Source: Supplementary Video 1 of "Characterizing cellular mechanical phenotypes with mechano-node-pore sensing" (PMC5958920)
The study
The authors push single cells through a microfluidic channel (PDMS on glass, 30 µm high) made of pores (25 µm wide), nodes (85 µm wide) and a long, narrow contraction channel. They use changes in electrical current to measure each cell's size and mechanical properties.

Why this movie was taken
It is a direct optical view of one cell at the entrance of the contraction channel, to go with the electrical measurements. The cell is an MCF-7 cell (malignant human breast epithelial line); no treatment is mentioned. It is driven by steady, non-pulsatile pressure of about 21 kPa at the inlet. The contraction channel is 12 µm wide. Single panel, greyscale, with no fluorescent marker mentioned. Recorded at 1000 frames per second (1 ms per frame if none were dropped; the file has 16 frames). No clock, scale bar or flow arrow is printed; the channel widths give the scale.

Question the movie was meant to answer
What happens to the cell's shape and motion where the channel width changes?

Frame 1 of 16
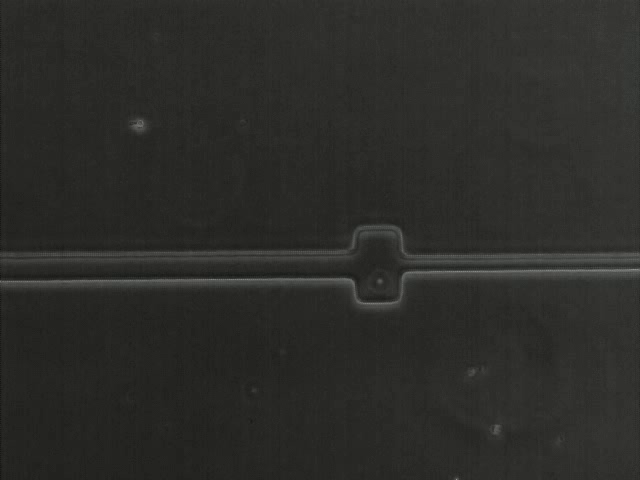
The system is a single suspended MCF-7 cell that steady pressure will carry from a 25 µm pore, through an 85 µm node, into a 12 µm contraction channel. MCF-7 cells in suspension are typically rounded and about 15–20 µm across, so such a cell should pass the pore freely but must elongate to enter the contraction. In other work, resistance to this squeezing comes mainly from the actin cortex, the viscous cytoplasm and the stiffer nucleus, with membrane folds supplying spare surface. Within milliseconds, the cell can respond only passively; transcription and substantial cytoskeletal remodelling are far too slow. The movie therefore probes how its existing structure yields as the fluid first slows in the wide node and then accelerates into the constriction.

No cell can be confidently identified yet: the pore and contraction look empty, so fluid can pass without a cell plugging the narrow channel. A small ringed spot sits off-axis in the node's side pocket, but it resembles specks outside the channel and is probably debris; whether it stays put will test this. One frame cannot show flow direction, but the cell should arrive from the wider pore, and this unobstructed state is the baseline for its transit.

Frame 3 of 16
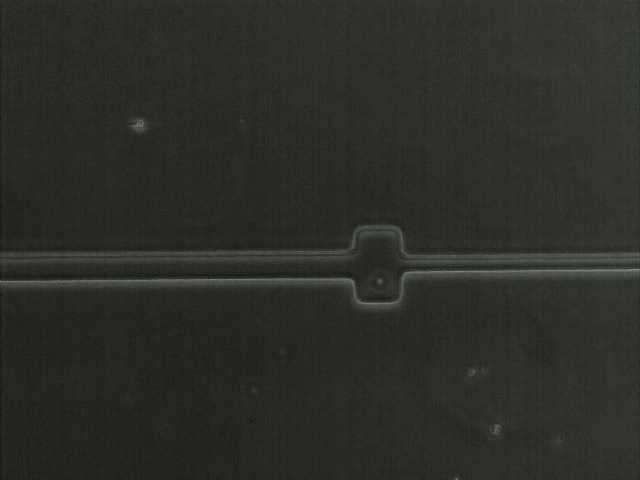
The MCF-7 cell has still not reached this part of the device, so nothing has been squeezed yet. Over about 2 ms, no cell body appears in the pore, node or contraction. If it arrives through the pore, it is still beyond the roughly 350–400 µm of pore in view, probably rounded and not yet compressed by the contraction walls.

The ringed spot in the node's side pocket holds its position, as do the specks outside the channel. This favours a fixed particle or surface blemish over the travelling cell, but 2 ms is a weak test because fluid in a side pocket is probably much slower than the central stream. Without a moving tracer, the flow itself remains invisible, so stillness here does not mean that the pressure-driven fluid has stopped.

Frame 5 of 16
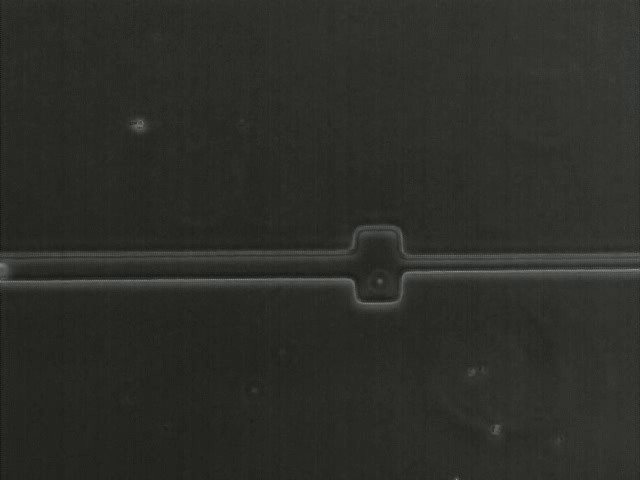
The MCF-7 cell is probably now arriving, carried along the 25 µm pore by the pressure-driven fluid. A bright, blunt body spans much of the pore's upstream end, where nothing was visible 1 ms earlier, so its front advanced at least about 10 µm in that millisecond. It enters from the wider pore, as expected.

The exposed cap is already roughly 15–18 µm across and lies near the midline with fluid on both sides, so the side walls are probably not squeezing it. Its rounded front is what cortical tension would produce in a suspended cell, but most of the body is still hidden, so neither its shape nor its full diameter is settled. If that width holds, the 12 µm contraction will have to narrow it by about a quarter to a third.

The node's ringed spot still has not moved, further supporting debris.

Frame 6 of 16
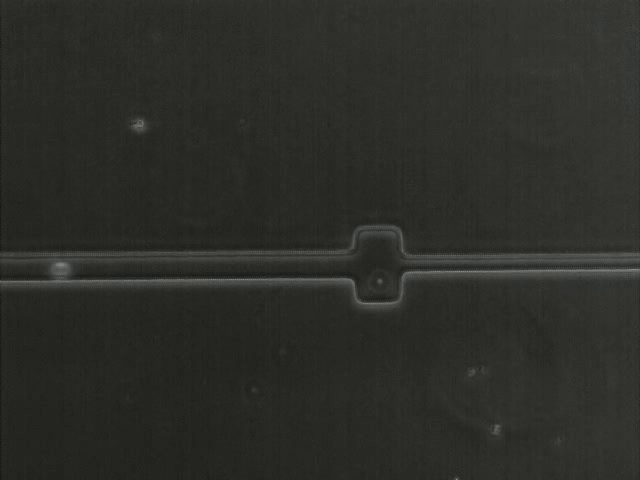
The MCF-7 cell is now wholly inside the pore and travelling freely with the pressure-driven stream, which confirms that the body seen arriving was the cell. Its front advanced about 65–70 µm in 1 ms, roughly 0.07 m/s, with no sign of sticking to the walls.

The cell is compact and near the midline, about 18–20 µm across and slightly longer along the flow. That small elongation may be motion blur rather than stretching. At this speed, fluid shear in such a pore should be only tens of pascals, probably too little for the actin cortex to yield much within milliseconds, so cortical tension can keep the cell nearly round.

The whole cell is somewhat wider than the cap suggested, so fitting the 12 µm contraction would require narrowing it by about a third to 40%. The nucleus cannot be distinguished, so whether it too must deform remains open.

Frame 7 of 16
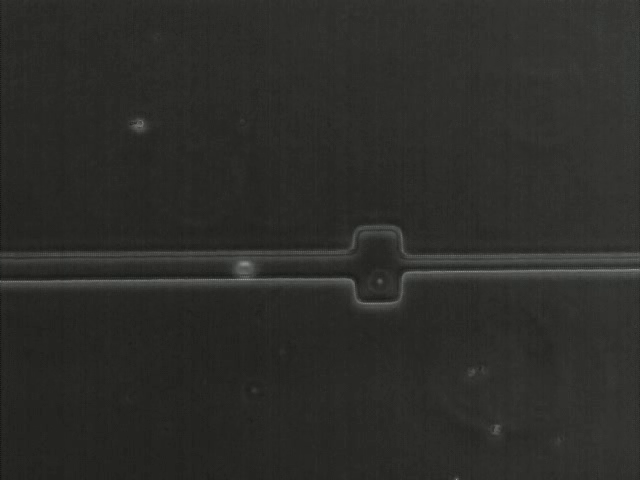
The MCF-7 cell rides the stream down the pore without measurable deformation. It moved about 200 µm along the channel and is now roughly 120 µm short of the node. It stays compact, about 18–20 µm across, and close to the midline, with no tail or lag that would suggest wall adhesion.

Nominal timing makes this about 0.2 m/s, three times the earlier estimate of 0.07 m/s. Constant pressure in a uniform pore should not triple the cell's speed, so dropped frames or uneven timing are likely. A late acceleration out of a slower region upstream is possible, so neither speed is secure. Even at 0.2 m/s, shear would still be only tens of pascals, and the cell's unchanged outline fits an actin cortex that can carry that load over this time.

This nearly round shape is the reference for judging what the node and contraction do to it.

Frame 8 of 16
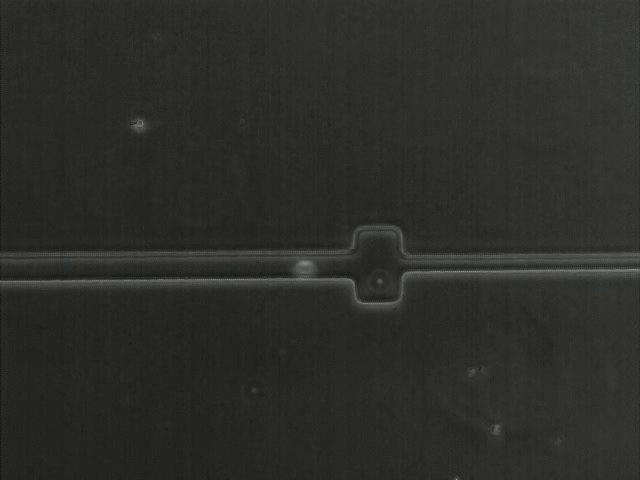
The MCF-7 cell is still being carried passively down the pore, and its front is now about 40 µm short of the node. It advanced about 65 µm in this interval, or 0.065 m/s at nominal timing, which matches the first estimate. The previous 200 µm step equals almost exactly three such steps, so two missing frames explain it better than a real acceleration, and the 0.2 m/s figure should be set aside.

The cell neither slows nor broadens as it nears the opening. In flow this viscous, the stream probably adjusts only within about one pore width of the node, so the cell has not yet felt the expansion. It remains near the midline, about 18 µm across and slightly longer along the flow, with no clear change beyond blur. At this speed shear is probably only around 10–20 Pa, a load its cortex evidently bears without visible yielding.

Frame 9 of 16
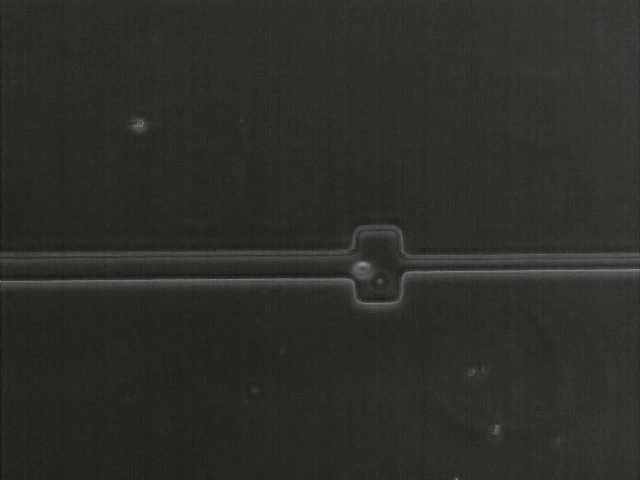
The MCF-7 cell has just entered the node and left the confinement of the pore, with its body now mostly inside the wider chamber. It advanced another 65 µm or so, which does not yet show slowing, because most of that path was still in the pore. Fluid should decelerate as the channel widens, but this node is only about 50 µm long, so a faster central stream probably persists.

The cell now looks a little rounder, about 20 µm long and 19 µm across, with a slightly sharper rim. Most of its mild elongation has gone, but its length is unchanged within measurement error, so there is no clear shape response to the expansion. Reduced motion blur from a cell just beginning to slow is the simplest explanation. Slight elastic recoil or compression along the decelerating stream could contribute, but the fluid stresses involved are probably only a few pascals. The inner ring may be optical, so it does not establish the nucleus.

The cell sits only about 2 µm off the midline, toward the unmoving debris, and has yet to reach the contraction.

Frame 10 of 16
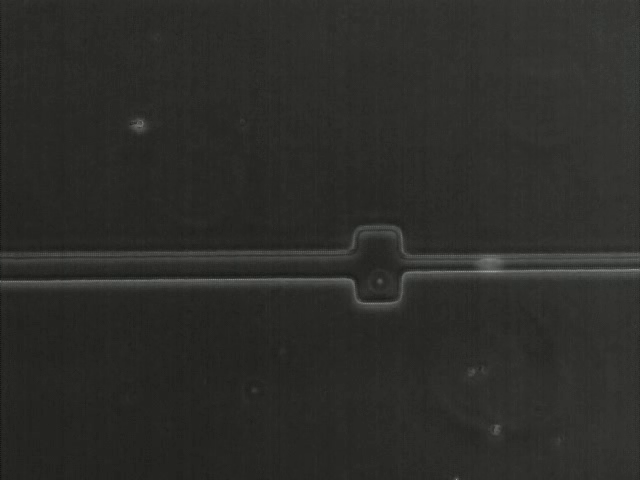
The MCF-7 cell has squeezed into the 12 µm contraction channel and deformed to fit it. The wall-to-wall gap is now filled by a body about 25 µm long, against about 20 µm in the pore on the same measure; part of that extra fifth is probably motion blur, since both ends are slightly softer. The cell's centre advanced about 140 µm, leaving its front roughly 110 µm inside, so the entry itself fell between frames.

No frame shows the cell at the mouth, so this movie cannot say whether it paused there. A path more than twice the pore step, much of it through the slower node, makes a missing frame likely. In another device, 18 µm MCF-7 cells took about 27 ms to enter a narrower, 10 µm constriction (PMC10786721), so a pause would not be surprising, but the devices may have been driven differently.

The 30 µm height lets a side-squeezed cell bulge vertically, out of view, as well as lengthen. A 19–20 µm sphere narrowed to 12 µm could become roughly 24–26 µm in the other two directions without losing volume, close to the length seen. That needs about 10–12% more surface, probably from unfolded membrane as the cortex and cytoplasm yield. The lost inner ring says nothing reliable about the nucleus.

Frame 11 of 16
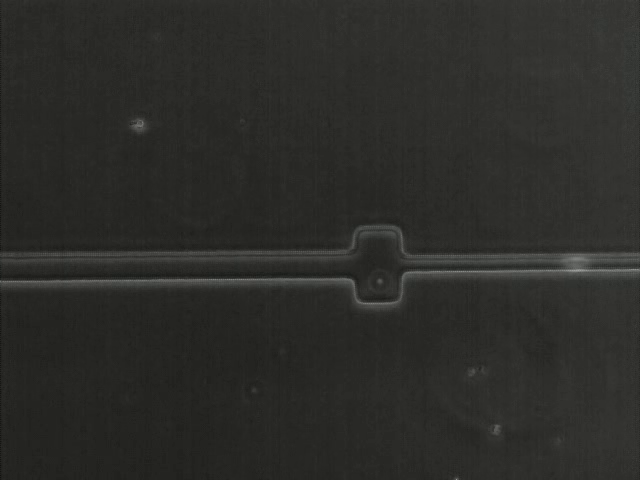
The MCF-7 cell is now moving along the contraction, held in its squeezed shape by the side walls. It advanced about 95 µm between these two views and did not lodge, so wall friction and any adhesion are too weak to arrest it; a thin fluid film probably lubricates the contact.

Its speed here is not settled. If one frame interval passed, the cell moved at about 0.095 m/s, 1.45 times its pore speed, though mean flow should double. If frames are missing, as in the pore, the same path took longer and the cell moved more slowly than it did there. No second step in the contraction exists to decide between these. The ratio matters because this method reads cell stiffness from it: speed in the contraction relative to the pore, scaled by cell size, falls as cells become stiffer (PMC8544830).

Its length stays about 25 µm, with no clear further lengthening. Most of the shape change therefore probably happened during entry, although blur could hide slower yielding of cortex and cytoplasm.

The earlier 140 µm jump through node and mouth fits one or more missing frames under either reading, so it should not be read as a very fast entry.

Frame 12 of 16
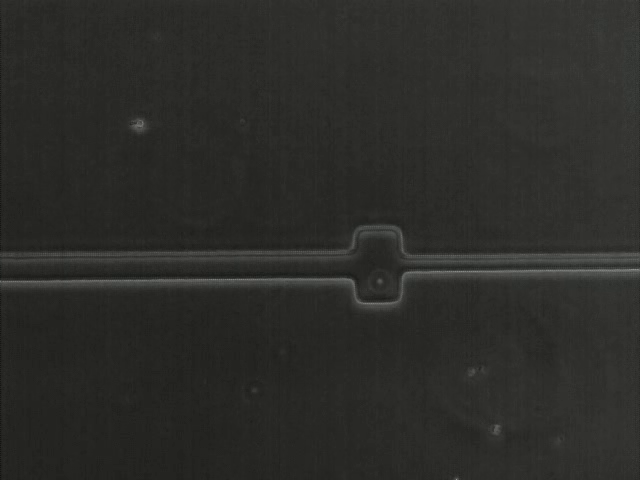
The MCF-7 cell has travelled on down the contraction and out of view, still moving rather than lodged. Its rear had about 85 µm left to cover, so leaving within one nominal millisecond requires at least roughly 0.085 m/s, which fits the previous step; a dropped frame could hide a slower exit. The cortex and cytoplasm therefore yielded enough, and wall friction stayed low enough, for this pressure to keep the cell moving. Its nucleus, never resolved here, either fitted the gap or gave way with the rest.

The channel behind it is clear, with no visible fragment or membrane tether. Gross tearing or strong adhesion is therefore unlikely, though fine tethers or small membrane leaks would escape this image.

Because the contraction is long, the cell is probably still squeezed. Its later creep and its recovery after release, which would help separate elastic from viscous behaviour, lie beyond this view. The ringed spot stayed put as the cell passed, further supporting fixed debris.

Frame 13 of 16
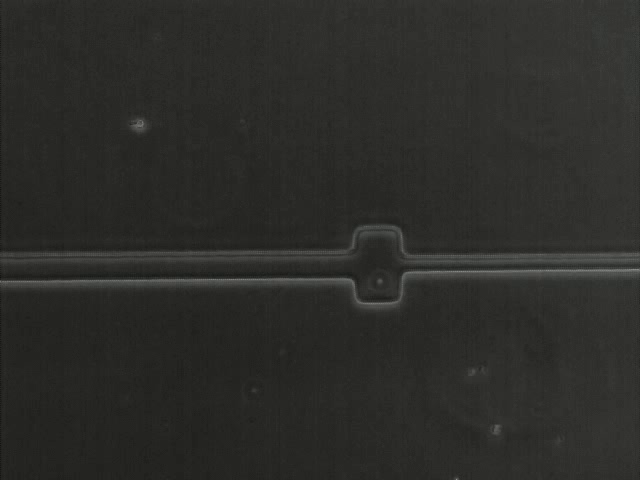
The MCF-7 cell remains downstream and out of view, and nothing visibly changes here over this nominal millisecond. It has not slipped back, as expected under steady forward pressure, and no fragment or trailing membrane has appeared in the part of the contraction it crossed.

No second cell has entered the roughly 350–400 µm of pore in view. For the electrical measurement, such spacing matters because a neighbour in the channel would add its own resistance and disturb the flow driving the first cell.

If the squeezed cell is still in the contraction, its cortex and cytoplasm may be relaxing under the imposed strain, but this view cannot test that. The empty channel shows only that the entrance was left clear, not whether the cell later slowed or recovered its shape.

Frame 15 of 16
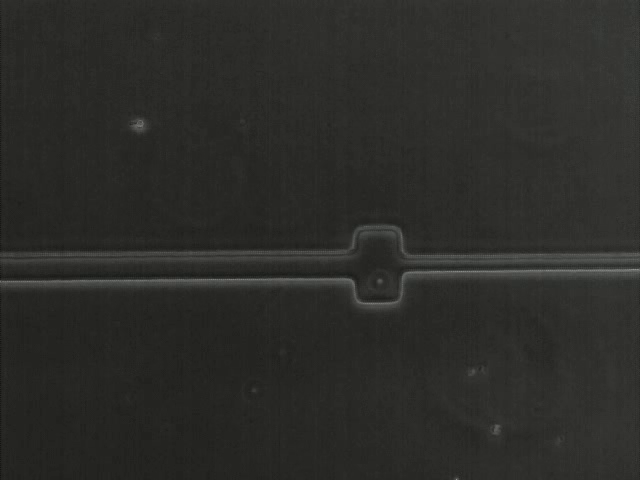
The MCF-7 cell has not returned to view, and this stretch of the system shows no visible change over two more nominal milliseconds. The node and the visible contraction stay clear, with no late fragment or trailing membrane. This slightly strengthens the case that the cell passed without gross tearing, although small blebs or leaks would not show.

No second cell has appeared in the pore either, so any follower is at least about 0.7 mm behind, counting only the channel in view. At the earlier pore speed, a cell just outside the view would still need roughly 7 nominal milliseconds to reach the contraction, which leaves the first cell's passage undisturbed for now.

If the first cell kept its last measured pace, it is probably a few hundred micrometres farther along and still squeezed; contractions in other devices of this type are 2–3 mm long (PMC8544830). Any continuing cortical or cytoplasmic relaxation would have to be inferred from the electrical signal, because this view covers only entry and early transit.

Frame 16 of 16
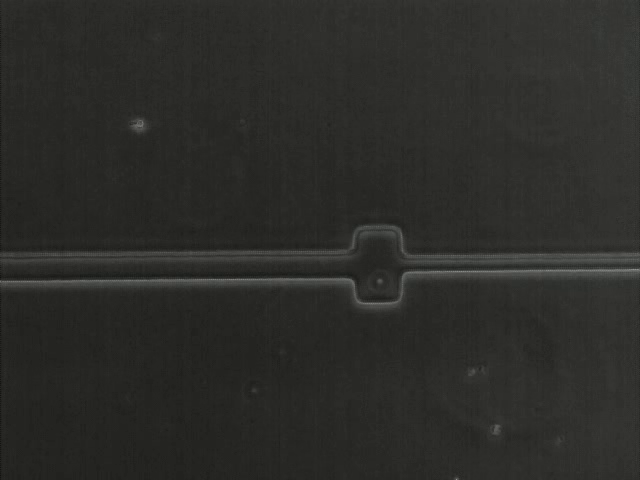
The MCF-7 cell stays downstream and out of view, and the system shows no visible change over this last nominal millisecond. The entrance remains clear, with no returning cell, follower or visible remnant.

Across the movie, the cell stayed nearly round while carried through the pore and into the node, then filled the 12 µm contraction as a body about a fifth longer and did not lodge in view. Confinement by the walls, rather than fluid shear alone, therefore probably produced the main deformation, with cortex and cytoplasm yielding passively and membrane folds supplying surface.

The contraction contained the cell in only two frames, which give one average displacement, cannot exclude brief slowing and, with frames probably missing, do not fix its speed. Slowing in the node and the moment of entry were not resolved either. Cortical stiffness, nuclear deformation and shape recovery remain unmeasured here; the cell's electrical transit and recovery signals would be needed to assess its mechanics.

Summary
Pressure-driven fluid carries a suspended MCF-7 cell through the device, and the contraction walls impose the main deformation. Times are nominal; uneven jumps suggest dropped frames. At 0–3 ms no cell was in view. At 4 ms its rounded front appeared in the pore, and at 5–7 ms it travelled near the midline, about 18–20 µm across and at about 0.07 m/s if its shortest steps are single frames, without visible sticking. At 8 ms it was in the node, slightly rounder. By 9 ms it filled the 12 µm contraction as a body about 25 µm long, partly blur. At 10 ms it had moved about 95 µm farther with no clear change in length, and by 11 ms it had left view. The entrance stayed clear through 15 ms. Cortex and cytoplasm probably yielded passively, with membrane folds supplying surface and unseen vertical bulging taking up volume. Active remodelling is too slow to explain this.

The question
Partly answered. Entering the wider node, the cell became only slightly rounder (frames 8–9), and reduced blur may explain this. Entering the contraction, it narrowed to fit the 12 µm gap and lengthened by about a fifth, from about 20 to 25 µm (frames 9–11); this is the clearest result. It did not lodge in view (frame 12). Its speed there is unresolved: about 1.45 times the pore speed if one interval separates frames 10 and 11, but below the pore speed if two or more do. Slowing in the node and the squeeze itself fell between frames, and a pause at the mouth cannot be excluded. The study's companion movie follows an MCF-7 cell leaving the contraction: it becomes round by the first frame in the node and moves there at about half its pore speed. That supports slowing in a node, but in another recording. One cell also cannot show what is typical.

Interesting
1. The cell gained no visible length between frames 10 and 11. Its cortex and cytoplasm may have yielded mostly during entry, with little later creep. The companion movie's cell rounds up by its first view after release, which suggests a largely elastic shape change. Confidence is low, given two blurred views and uneven timing. Faster imaging along the whole contraction and after exit, with and without latrunculin, would test this and actin's role.

2. The squeezed cell left no visible fragment or tether (frames 11–16). Its membrane may have enough folded reserve for the roughly 10–12% extra surface estimated, and its adhesion may be weak. Confidence is moderate against gross tearing, low about small leaks. Propidium iodide entry and a membrane dye would test this; hypotonic swelling would reduce the reserve.

3. The ratio of contraction to pore speed, which this method uses as a stiffness readout (PMC8544830), cannot be read from this movie. Ratios of about 1.45, 0.72 or 0.48 all fit, depending on how many frames are missing. In the companion movie, at the same stated pressure and frame rate, the shortest steps are about ten times smaller and the cell moves slightly slower in the contraction than in the pore. Frames carrying their own time stamps, with tracer beads and altered wall coatings, would separate timing, flow and wall friction.

